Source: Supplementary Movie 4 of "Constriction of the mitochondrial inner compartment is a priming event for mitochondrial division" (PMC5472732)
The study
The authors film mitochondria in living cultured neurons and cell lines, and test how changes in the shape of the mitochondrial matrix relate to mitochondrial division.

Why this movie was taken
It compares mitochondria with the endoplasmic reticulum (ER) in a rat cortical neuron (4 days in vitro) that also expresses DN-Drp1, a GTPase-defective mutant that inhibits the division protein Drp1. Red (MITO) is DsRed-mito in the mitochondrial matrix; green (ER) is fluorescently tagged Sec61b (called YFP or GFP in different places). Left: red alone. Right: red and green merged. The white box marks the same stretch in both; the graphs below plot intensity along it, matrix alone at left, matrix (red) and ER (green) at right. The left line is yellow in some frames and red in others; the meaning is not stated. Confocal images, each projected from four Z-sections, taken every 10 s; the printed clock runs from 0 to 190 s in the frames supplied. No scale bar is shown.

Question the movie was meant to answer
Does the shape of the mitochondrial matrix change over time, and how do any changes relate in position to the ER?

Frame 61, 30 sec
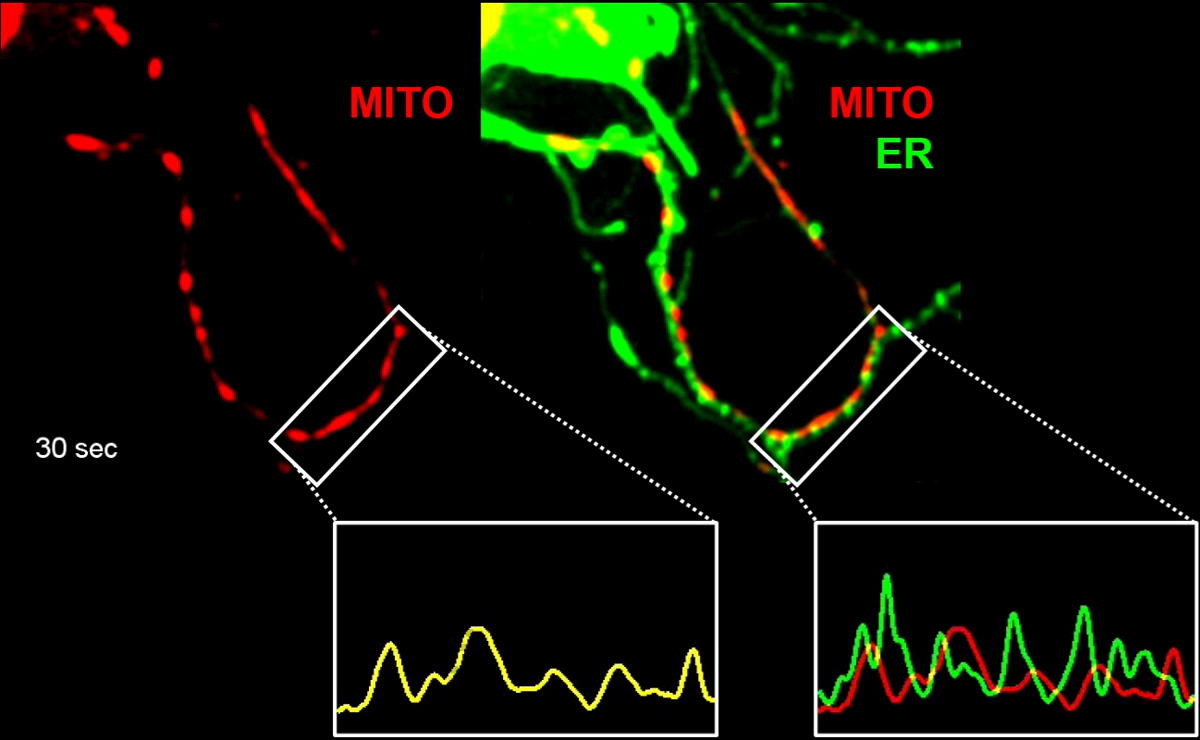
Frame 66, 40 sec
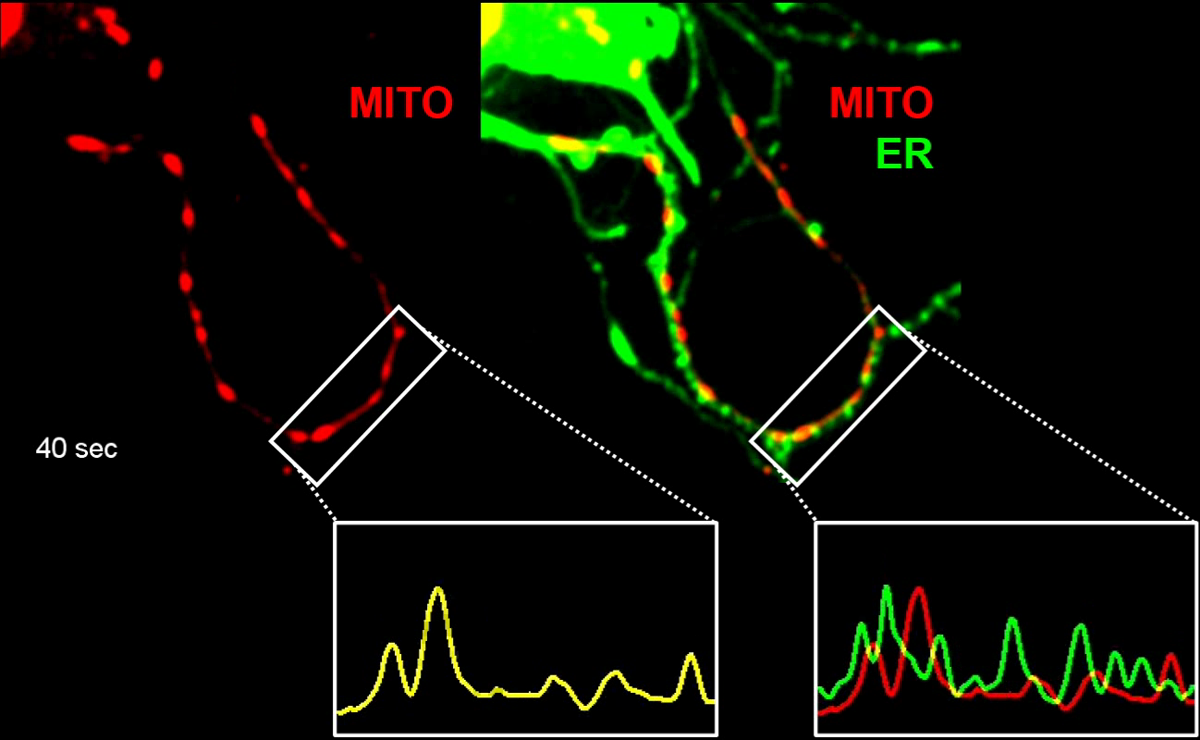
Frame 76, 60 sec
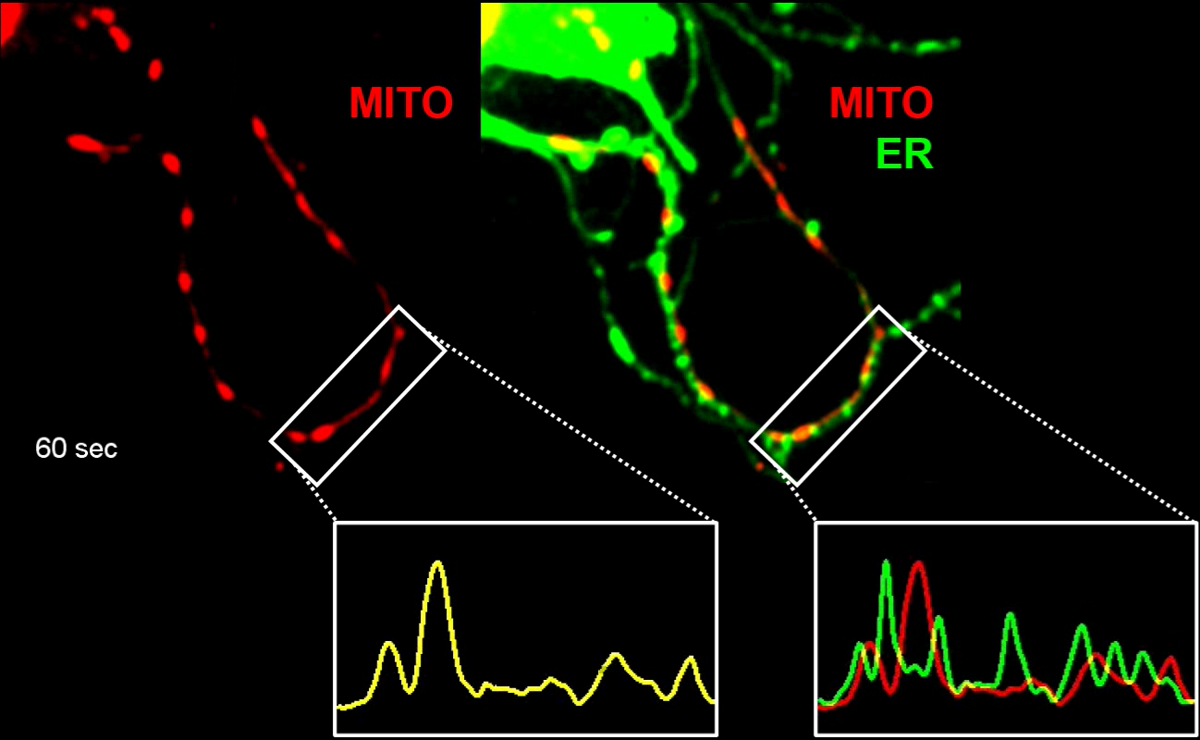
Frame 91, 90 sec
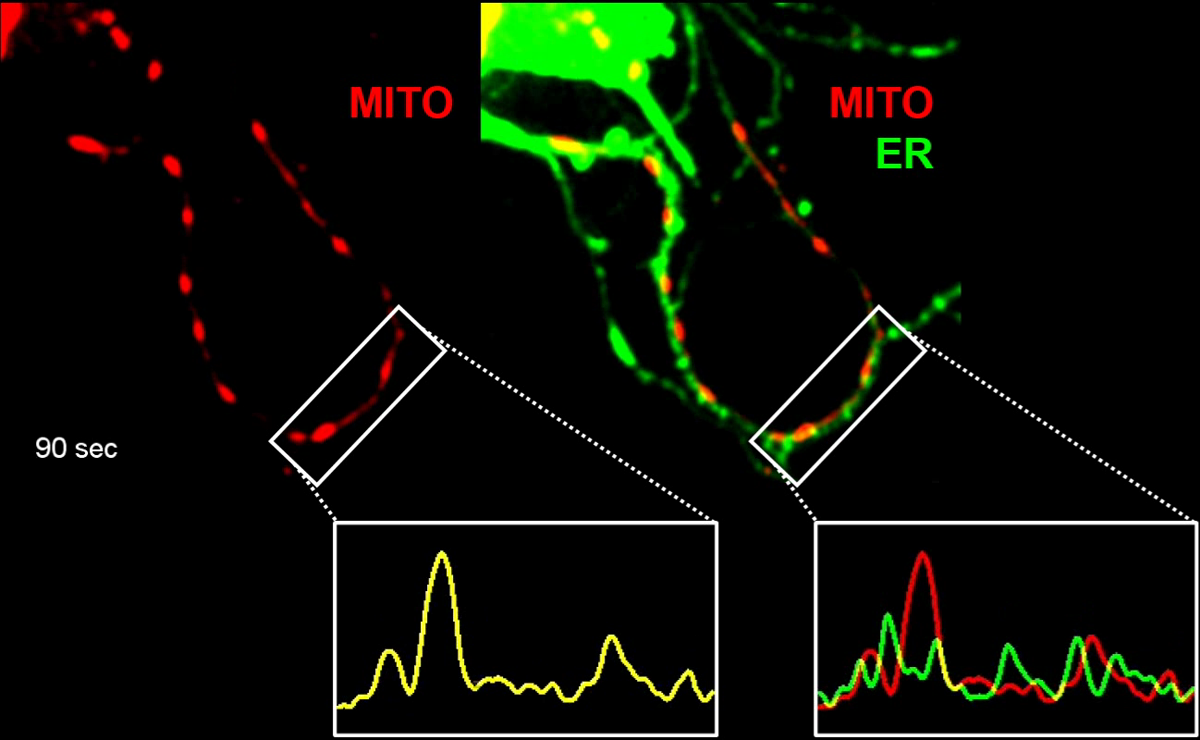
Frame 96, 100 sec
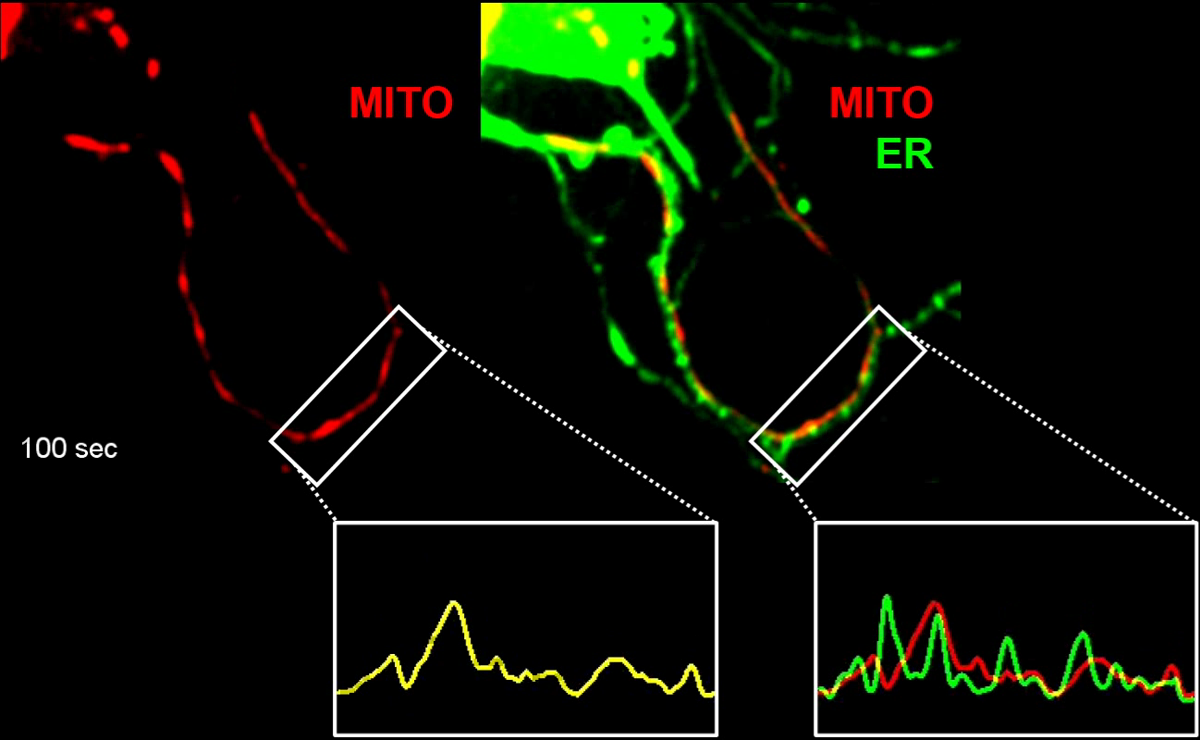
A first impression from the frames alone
Matrix content moves from one preferred swelling site to the next, past an unmoving ER peak. Seen: at 20 s the third swelling is the tallest. At 30 s it broadens somaward. At 40 s it is gone and one tall, narrow swelling stands at the second site, where only a small shoulder lay at 10-20 s. This swelling stays until 90 s, then spreads distally as the thread relaxes. The landing place matches a site that also swells at 130 and 160 s, so this looks more like draining and filling between fixed sites than free sliding. Inference: connected beads under membrane tension could coarsen, with one bead draining its neighbour through an open neck. That would make an ER-adjacent neck a permeable bottleneck and not a cut.

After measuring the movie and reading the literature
Mitochondrial bulge moves past a fixed ER spot
In one beaded nerve-cell mitochondrion, a bulge of internal material disappeared from one place as a small neighbouring bulge about 1.6 micrometres away grew by a matching amount, although a spot of endoplasmic reticulum between them stayed still.

Mitochondria in this neuron repeatedly turn from a smooth thread into a string of beads, and the source paper says the pinched sites are set by contact with the ER. Did one bead's contents move to the next, past an ER spot? The deciding tests (photoactivated matrix, an outer-membrane marker, faster imaging) cannot be run on these files, so the mechanism is untested.

The event itself is real: one event in one mitochondrion. I traced the thread at all 20 true time points and summed the matrix signal across it. At 20 s the third bead peaks at 256 px; at 30 s it is broad and peaks at 246; at 40 s it is gone and one tall bead stands at 226, where only a small shoulder had been. It stays until 90 s. Other beads do not make this move, and the ER peak between the sites stays at 234-237 px throughout. The third region falls from 727 to 283 as the second rises from 302 to 674; the pair loses 7%, the whole thread 8.5%. This is the largest opposed change of 19 steps. Bead cores are clipped, and the fourth bead also loses signal, so exact conservation cannot be claimed.

The 30 s profile is poorly explained as a mixture of its neighbours in time: residual 33%, against 5-25% at 17 other time points. Matrix lies over the ER peak then, rising from 0.49 to 1.32 of the local mean. This favours a bulge shifting and merging over draining through a fixed ER-marked neck, but 10 s sampling leaves both open. Of four ER peaks measured, two changed from trough to bulge and two stayed troughs. The paper's rule thus holds at half of them through the episode.

Several measurements go against a simple story. Elsewhere in the same thread a bead vanished without a matching gain. In Movie 2, neighbouring beads give way to single larger ones within 5 s, but the signal budget fails and there is no ER label. Movie 3's episodes last one time point each.

The paper stresses conserved sites. Fig. 3c,d apparently prints this stretch at 30 s, in mid-transfer, without comment in the passages I read. Pearling as a tube instability is known from the review I opened, which in those passages reports no pearl passing an ER spot; its primary sources were not opened. What remains is a single, modest case: an ER-rich spot need not hold a constriction throughout a beading episode.

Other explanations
(1) Draining and filling between fixed sites through an open neck (about 25%): for, both end positions lie between ER peaks, the second site already had a shoulder that did not move from 224-225, and a peak recurs near there at 130 s; against, the 246 px intermediate and matrix over the ER peak at 30 s. At 10 s sampling this is not excluded. (2) Independent deflation and inflation by water or ion flux without transfer (about 12%): the paper attributes bulging to K+ and water influx. Against, dilution would not double summed DsRed signal (302 to 674). For, display contrast and clipping are uncalibrated, and the region at 16-42 px lost 276 to 65 (40 to 60 s) while its neighbour gained only 383 to 416. (3) Focus, projection or drift artefact (about 5%): against, other beads and ER stay put in the same images. (4) Whole-mitochondrion sliding, or a separate short mitochondrion moving and fusing (about 3%): against, fixed neighbours and a continuous thread before and after; no outer-membrane marker to exclude it. (5) Light damage may trigger such beading when fission is blocked (abstract of PMC11853634); this concerns the cause of beading and would not remove the observed change.

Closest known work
PMC5472732 (source; opened): same movie and beading; claims conserved sites at ER contacts; no within-episode transfer in the passages read. PMC13627768 (2026 review of mitochondrial pearling; opened by keyword passages): nearest other paper opened; same kind of beading, framed as a Rayleigh-Plateau-type instability, citing Sturm 2025 and Landoni 2026, with nucleoids displaced toward pearl centres; the passages retrieved contain no pearl absorbing its neighbour or passing an ER spot. Left as possibly new: one bulge relocating past a still ER spot, 1 event. I did not open the primary papers Sturm 2025 and Landoni 2026, so earlier description of pearl merging is not excluded. PMC11853634 (pearl-necklace mitochondria from phototoxicity; opened by keyword): similar look; no such event in the passage returned. PMC7478960 (abstract only): motor-driven nucleoid transport at ER contacts, a different process. Coarsening of pearled membrane tubes is recalled from memory, a lead only.

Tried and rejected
First centreline trace strayed off the mitochondrion and was discarded for a minimal-cost path. Time-blend explanation of the 30 s frame disfavoured. Movie 3 could not test hand-off. Movie 2 budget test failed: region 15-51 fell 61 to 11 while 51-90 rose only 71 to 76, inset total 361 to 256; clipping is a possible, untested reason. Movie 2 magenta inset shows joint shifts of all beads and was not used. One-to-one conservation elsewhere in the main thread failed. ER peaks 212 and 276 stayed matrix troughs, as the paper's account predicts, and matrix and ER were negatively correlated along the box at 0-30 s and again from 130 s (-0.07 to -0.40), positive only at 40-100 s and 120 s (0.17 to 0.29).

